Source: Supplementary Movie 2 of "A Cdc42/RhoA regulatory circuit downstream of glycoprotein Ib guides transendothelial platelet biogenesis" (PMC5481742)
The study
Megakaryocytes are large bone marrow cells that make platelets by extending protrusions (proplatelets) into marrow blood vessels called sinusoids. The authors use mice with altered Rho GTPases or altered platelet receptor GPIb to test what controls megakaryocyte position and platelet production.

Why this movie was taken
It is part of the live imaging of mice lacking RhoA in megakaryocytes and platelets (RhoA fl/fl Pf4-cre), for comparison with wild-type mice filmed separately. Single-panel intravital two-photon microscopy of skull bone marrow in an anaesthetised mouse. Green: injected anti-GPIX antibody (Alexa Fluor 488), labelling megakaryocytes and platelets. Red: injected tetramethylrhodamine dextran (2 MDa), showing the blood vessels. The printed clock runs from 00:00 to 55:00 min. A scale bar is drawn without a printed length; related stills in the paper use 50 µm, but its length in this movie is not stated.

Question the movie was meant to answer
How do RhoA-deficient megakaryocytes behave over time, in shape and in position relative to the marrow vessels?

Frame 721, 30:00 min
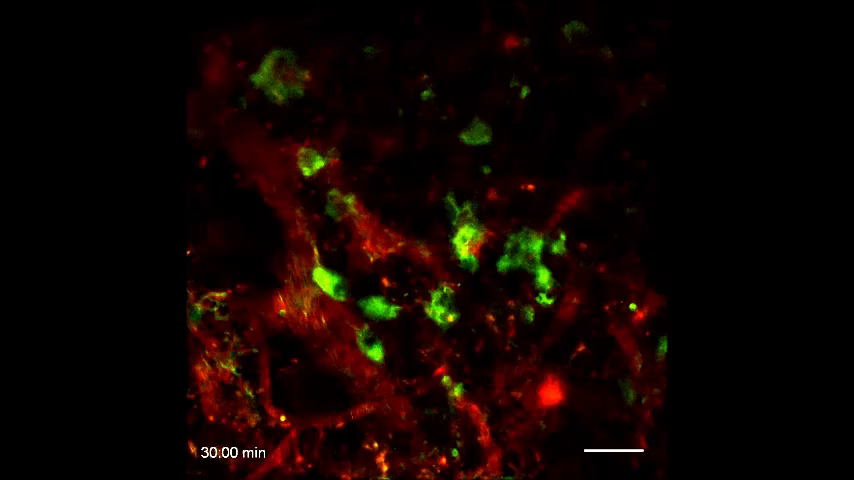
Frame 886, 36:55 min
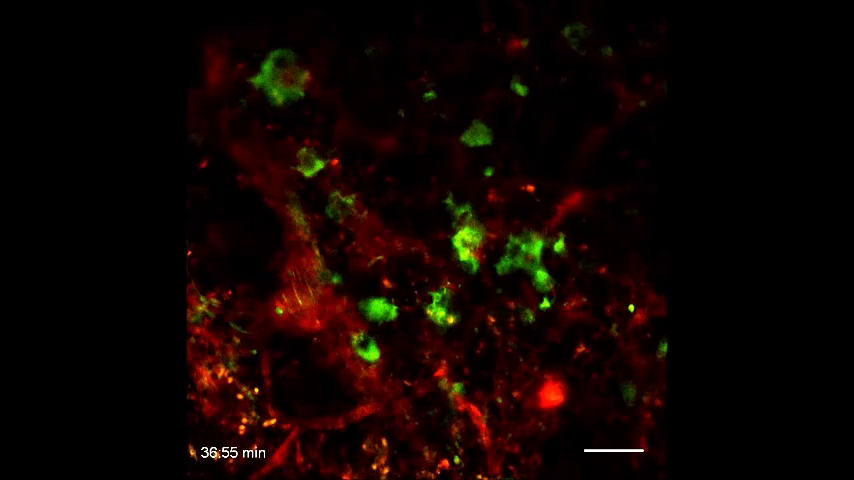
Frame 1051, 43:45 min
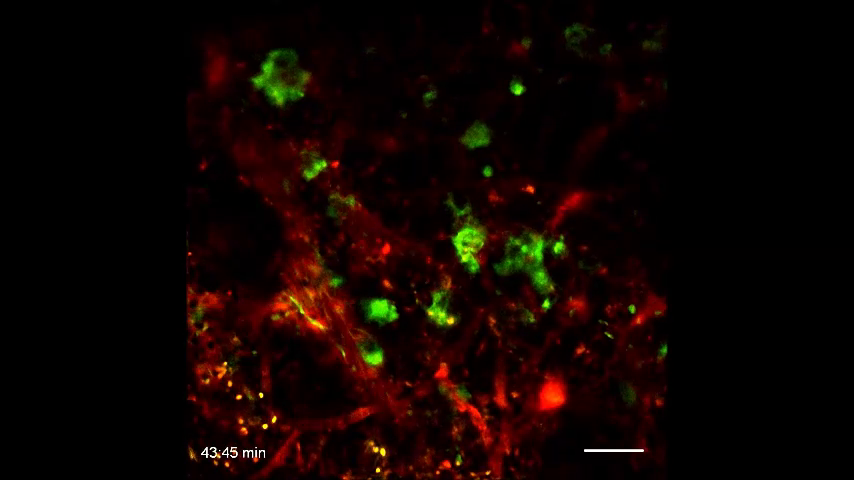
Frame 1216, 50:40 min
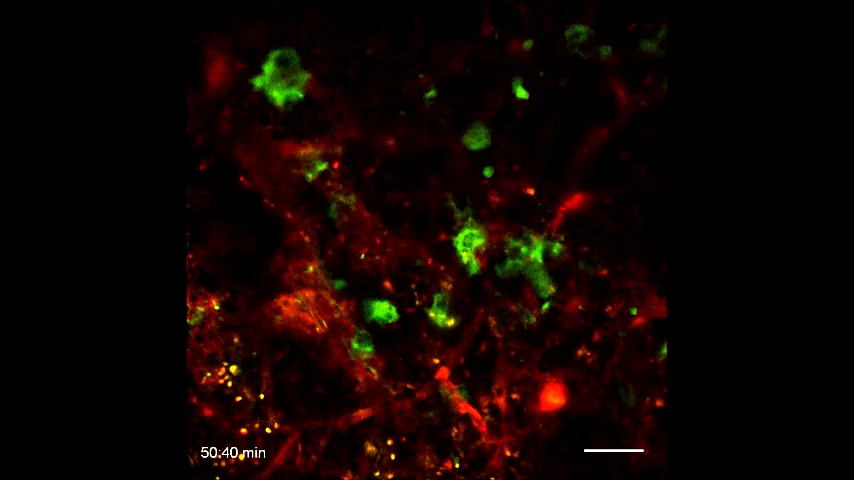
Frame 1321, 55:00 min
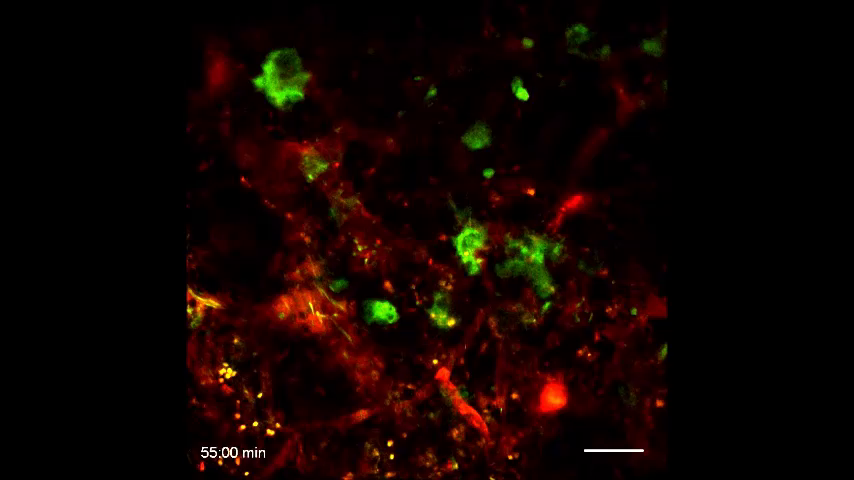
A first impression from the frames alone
Long-held megakaryocyte lets go abruptly and is lost into flow within seconds. Frames: the cell keeps its site and dark centre for most of the movie, shifts and rounds by about 50:15-50:40, and its site is empty by 51:55 while the blocky cell and wall knob are unchanged. The dense record in the notes places a rounded body in the lumen at 51:40 and none at 51:45. Inference: the last adhesions failed one after another and shear took the whole cell, without a lasting proplatelet or a burst of fragments. The abrupt kinetics differ from the large body's creep, so release may have an adhesion-failure step separate from wall crossing.

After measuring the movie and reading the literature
Wall-held megakaryocyte slides, then vanishes into blood flow
In one movie, one platelet-making cell lacking RhoA sat at a bone marrow vessel wall for about 19 minutes, slid along it for nearly 3 minutes, then appeared in the open vessel and left the imaged plane within 15 seconds, with no large fragments seen.

The claim rests on one cell in one movie, and the tests that would settle it (depth stack, nuclear dye, flow measurement, adhesion block) cannot be run on this file.

What is seen is clear. From 30:00, when the movie jumps to a different plane, a GPIX-positive cell with a dark centre sits against the right wall of the large sinusoid, with dextran on its left and little on its right. It stays to about 48:45, wandering by 10-12 pixels while its visible area shrinks. It then slides up-left along the wall, about 27 µm in 165 s if the scale bar is 50 µm, unevenly. At 51:30 it is at the wall. At 51:40 that place is empty and one bright round body lies about 23 µm further on the same line, over the lumen. At 51:45 it is gone and does not return in the frames examined to 55:00. The blocky neighbour stays within a pixel at steady brightness, so drift, a splice or refocusing at that moment are unlikely.

The first reader's interpretation needs narrowing. A slide of nearly three minutes leads into the loss, so the contrast with the earlier large body, which also crept along this vessel, is weaker than claimed. The last step is at least 14 times the mean slide, but only about 6 times its final phase. Successive adhesion failure and shear are untested; a stretching tether or crawling would look the same. That the whole nucleated cell left is inferred from the dark centre, which fills in before release. Absence of fragments holds only for pieces above about 42 µm².

The shrinking area leaves some room for escape in depth. A passing clump is less likely: three other one-frame bodies, all smaller, in about 440 sampled frames, and none at this spot in the second half.

None of five other movies shows a clear second case. Movie 5 has a partial analogue, a fragment of about 17 µm that loses its neck, creeps and vanishes. Flags in Movies 4 and 6 were not inspected, and one wild-type movie without a loss is weak evidence.

The source paper already reports entire RhoA-null megakaryocytes entering sinusoids, sticking there up to 30 min, and releasing very large fragments; Fig. 3e shows the other body in this movie. A 2025 study reports integrin-null megakaryocytes leaving marrow intact and detaching more under flow; a 2018 study calls detachment unclear. What is left as new is the timing in a single cell.

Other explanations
1. The cell leaves the focal plane rather than the site (0.12). For: single plane, shrinking area during the hold. Against: neighbours steady at the event, body in the lumen at 1240, no return in 3.3 min.
2. The 51:40 body is an unrelated passing aggregate and the cell left separately (0.08). For: three other one-frame green bodies occur (frames 121, 253, 592; 126-220 µm²). Against: 3 in about 440 sampled frames, all smaller than 412 µm² and none at this spot in the second half, so coincidence in the exact frame is about 1% by rough count. The cell's disappearance stands either way.
3. Identity: a large proplatelet-like fragment rather than a nucleated cell (about 0.35-0.5; overlaps the main reading). For: the Movie 5 fragment is similar in size, about 17 µm; the dark centre fills in before release. Against: a dark centre for most of about 19 min, which the Movie 5 fragment lacks.
4. Splice, drift or dropped frame (<0.02): no frame-difference peak at the event and a fixed blocky cell.

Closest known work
Nearest: PMC12507435 (eLife 2025; passages read; Video 3 and Fig. 4D-E not viewed). beta1/beta3 integrin-null MKs enter sinusoids intact; intravital two-photon with anti-GPIX and rhodamine dextran follows cellular distortions and exit of the marrow; mutant MKs detach more in a flow chamber at 300 s-1. Same: whole-cell exit into the lumen, weaker hold under flow. Differs: genotype; timing of release after luminal holding is not given in the passages read, but its video could show it.
PMC5481742 (source; passages read): entire-MK transmigration, luminal adhesion, large fragment release in these mice. Differs: no detachment timing for this cell.
PMC6211653 (2018; passages read): large protrusions are the main entry mode; the detachment mechanism is 'currently unclear', shear possibly plus a regulated step; cites migration of entire MKs (1981). Differs: no hold-slide-release track in the passages read.
PMC9745136 (abstract only): marrow MKs circulate and lodge in lung.
Left as new: the timing in one cell.

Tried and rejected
Rejected drift, splice and refocus at the event. Tested the passing-aggregate idea by listing large green bodies in the lumen box after frame 820: only frame 1240; and by a lost-object screen that also finds this loss and the known Movie 5 loss. Searched three frames after release for fragments over 60 px: none, blind to smaller ones. Size could not tell whole cell from fragment. 51:35 could not be sampled. Withdrawn: my own description of the slide as accelerating; the speeds go medium, slow, fast. Rejected: the reader's contrast of purely abrupt loss with the other body's creep, because this cell creeps too.

